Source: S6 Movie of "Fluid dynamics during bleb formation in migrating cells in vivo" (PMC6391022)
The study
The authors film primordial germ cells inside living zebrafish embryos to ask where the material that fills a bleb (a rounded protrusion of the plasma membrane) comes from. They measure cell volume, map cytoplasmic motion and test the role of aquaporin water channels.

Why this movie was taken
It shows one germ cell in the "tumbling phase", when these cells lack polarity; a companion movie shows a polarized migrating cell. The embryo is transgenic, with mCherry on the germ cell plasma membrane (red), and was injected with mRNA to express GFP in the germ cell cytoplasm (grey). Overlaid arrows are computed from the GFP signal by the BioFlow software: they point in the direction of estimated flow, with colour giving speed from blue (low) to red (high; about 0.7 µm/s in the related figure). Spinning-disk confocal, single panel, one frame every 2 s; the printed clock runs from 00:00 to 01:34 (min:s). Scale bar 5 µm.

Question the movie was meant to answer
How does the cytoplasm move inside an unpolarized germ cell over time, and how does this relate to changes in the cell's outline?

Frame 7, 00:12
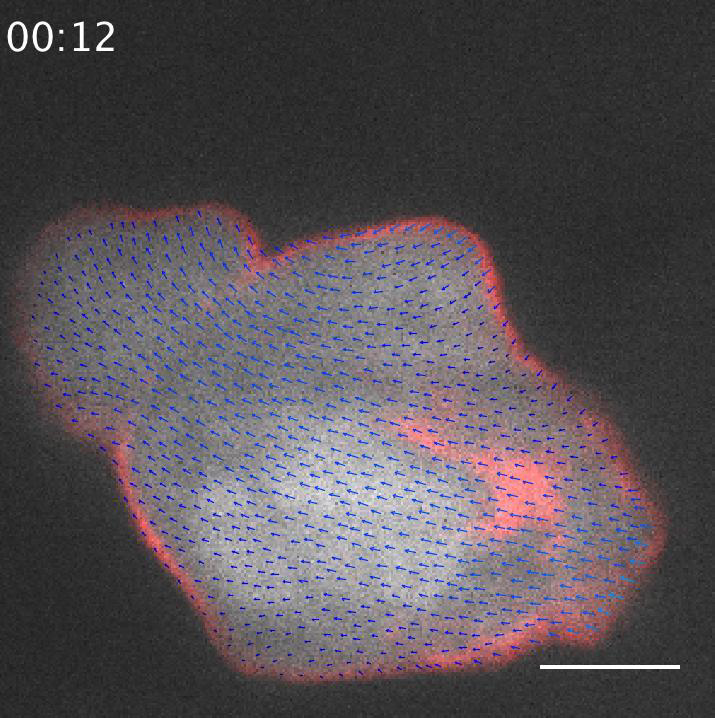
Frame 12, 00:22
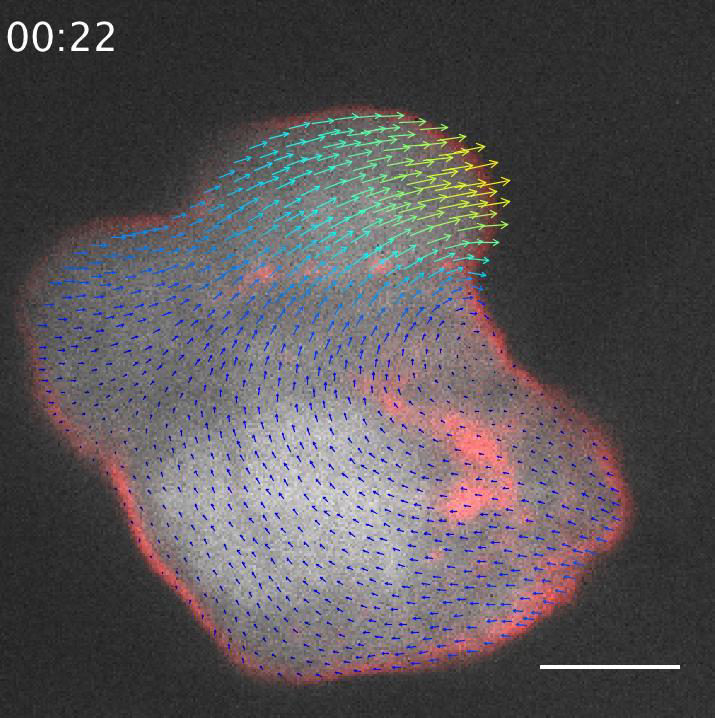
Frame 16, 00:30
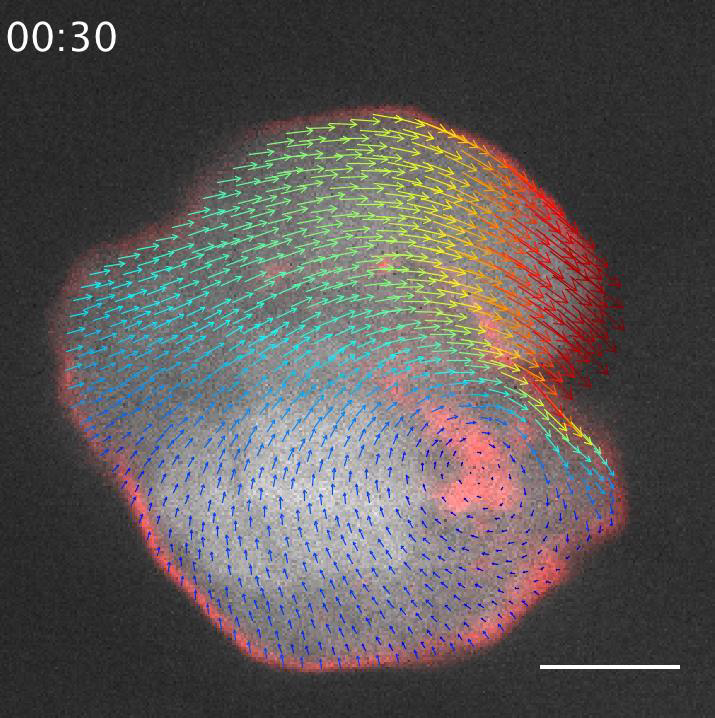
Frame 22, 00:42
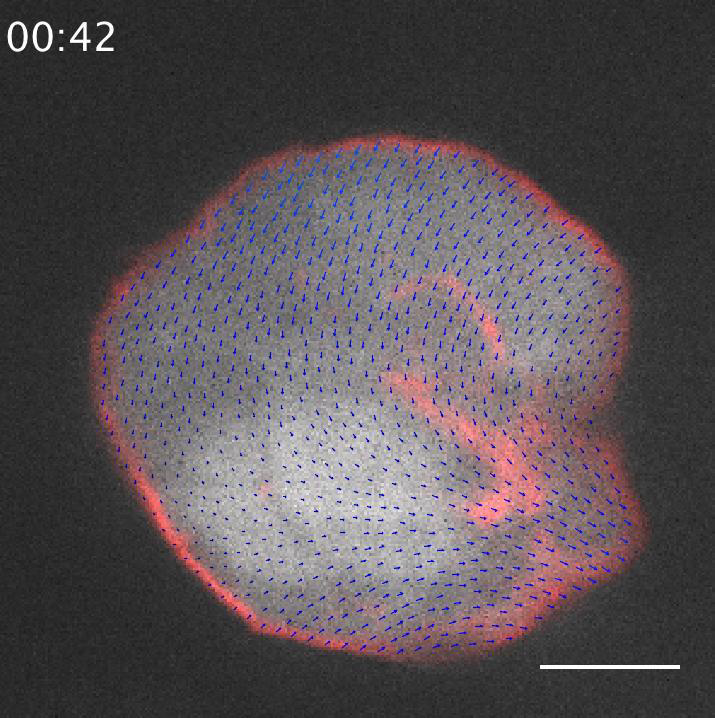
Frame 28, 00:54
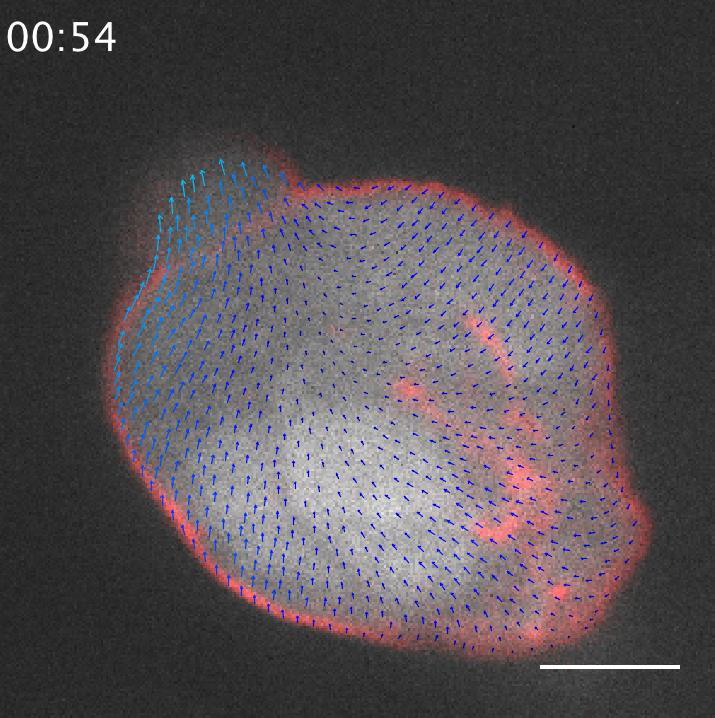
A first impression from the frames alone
Blebbing travels around the cell twice in the same rotational sense, like a circus movement. Frames: blebbing starts on the upper left (frame 2), moves to the adjoining notch and roof (frame 9), then sweeps down the right flank (frames 12-17). A second bleb enters on the upper left (frame 28), crosses the roof (frame 33) and again sweeps down the right flank (frames 37-39). Both passes run clockwise in this view, about 50 s apart at their starts, and no visible bleb spreads the other way. Established: rotating blebs called circus movements occur in dissociated embryonic cells. Inference: this 'unpolarized' cell may not bleb in random directions. Cortex rebuilt at the trailing side could block backward spread while the leading neck keeps peeling. The first pass begins as two separate blebs, and only two passes are seen, so chance is possible.

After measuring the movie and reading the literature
Blebs sweep sideways, twice the same way
In one zebrafish germ cell thought to bulge in random directions, two of two bouts of bulging crept sideways around the upper part of the outline in the same direction, each covering less than half of it.

What cannot be tested comes first. This is one cell, one optical plane and two bouts, with no cortex label. Cause, and any memory of direction, stay open.

This germ cell is filmed while tumbling, a state in which the paper says cells extend blebs in all directions. The first reader saw blebbing travel twice around it in the same sense. The sideways travel is real, in 2 of 2 bouts; 'around the cell' is not.

I plotted edge velocity against angle and time. Two diagonal bands stand out, none of opposite slope, and they persist with masks that resist the drawn arrows. The first runs from left to right flank in about 32 s, the second from upper left to right flank in about 24 s, both near 5 degrees per second. Eleven to fourteen times more new area appears on the clockwise side, and the leading neck advances at 0.7 um/s.

Several measurements count against a clean rotating wave. The first bout is a slow bleb, then a separate one bursting at its notch, with one backward step, then a sweep. Each bout covers less than half of the outline and stops at the same right-hand notch. The lower half never blebs; its right side pulls in during sweeps and refills between them, as the paper's redistribution of cytoplasm would predict. Both bouts begin blurred, and in-plane area rises 5 to 12%, so a bleb rolling into focus may contribute.

The best explanation is lateral spreading at one neck while the other side holds. An inner membrane line remains where the old surface was and lengthens with the neck. That this is membrane peeling from cortex, blocked behind by rebuilt cortex, is inference.

The shared direction is weak evidence for memory. Two bouts agree by chance half the time. In projections, peaks of advance shift sideways in three further cells: one twice anticlockwise, one once anticlockwise, one clockwise and then back. Thus 2 of 3 cells with repeated runs keep their sense, which chance can give, and there is no common handedness. A fixed bleb-prone half, such as an emerging front, explains the repeated path as well.

Figure 3 prints only the first 16 s, as two consecutive blebs; the later sweeps are not described. The nearest opened paper, PMC7588466, maps where germ-cell blebs start and, in the passages read, not how they travel. Rotating 'circus' blebs are known in embryonic cells, though I found no open primary account. What is left is a measured in vivo case of a known kind. Volumetric recordings of many apolar cells, with actin and ezrin labelled, would decide.

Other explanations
1. An out-of-plane bleb rolling through the focal plane (about 20-25% as main cause). For: each pass begins blurred and dim on the upper left (frames 1-2, 28-31); area rises 5-12%. Against: the advancing neck is sharp and follows the visible old outline. Not excluded without z-slices.
2. A fixed bleb-prone half (emerging front, or soft surroundings) with a chance start at its left end. For: same sector, same stopping notch, lower right retracts both times. Compatible with lateral spreading; about 50% as the reason for the repetition. Untested.
3. Independent blebs in a chance sequence. Fits frames 1-9, which the paper labels as two blebs (Fig 3), but not the smooth pass 2. About 5% for the later sweeps.
4. Arrow overlay, drift or cell rotation. Same bands with arrow-resistant masks; the rest of the outline moves little. Interior rotation was not measured: the script returned nothing. Under 5%.

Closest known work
Nearest opened: PMC7588466 (passages). Same: zebrafish germ cells; it plots bleb initiation angle around the perimeter, defines a bleb-prone region, and reports blebs around the whole edge of apolar cells. Different: in those passages, no order or sideways travel of blebs. What is left as new: only the measured one-way lateral travel of blebs, in one cell.
Other papers, opened in passages:
- PMC8260996: apolar germ cells protrude in all directions; no circus or rotation match.
- PMC9337749: bleb review; cites Fundulus deep-cell work; no circus or rotation match.
- PMC5532237: Dictyostelium geometry model, actin scar left behind; its abstract says blebs prefer concave regions, like the notch bleb at frame 9. No travelling bleb in the passages.
- PMC5010735: run and tumble, more blebs in tumbles; no circus or rotation match.
- PMC3989058, PMC3863412: term search, no match.
Lead, not tested: circus movements, blebs rotating around dissociated embryonic cells. I know of them but found no open primary paper in 10 searches. They make the phenomenon a known kind; here it is in vivo, in a germ cell, and under half a turn.

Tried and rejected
- 'Around the cell twice': rejected; each pass covers less than half the outline.
- One handedness for all cells: against it, runs go both ways and S4 reverses.
- My earlier draft said same-sense repetition occurs only in S6; a check shows S1/S3 cell-1 also has two runs in one sense (anticlockwise). Corrected.
- Arrow overlay as the source: rejected with arrow-resistant masks.
- Repeated or spliced frames: none.
- Interior rotation: not measured; a check gave no output.
- Statistical proof of directional memory: not possible with 2 passes; no shuffle test was run.
- Literature: 10 searches found no open primary paper on circus movements.

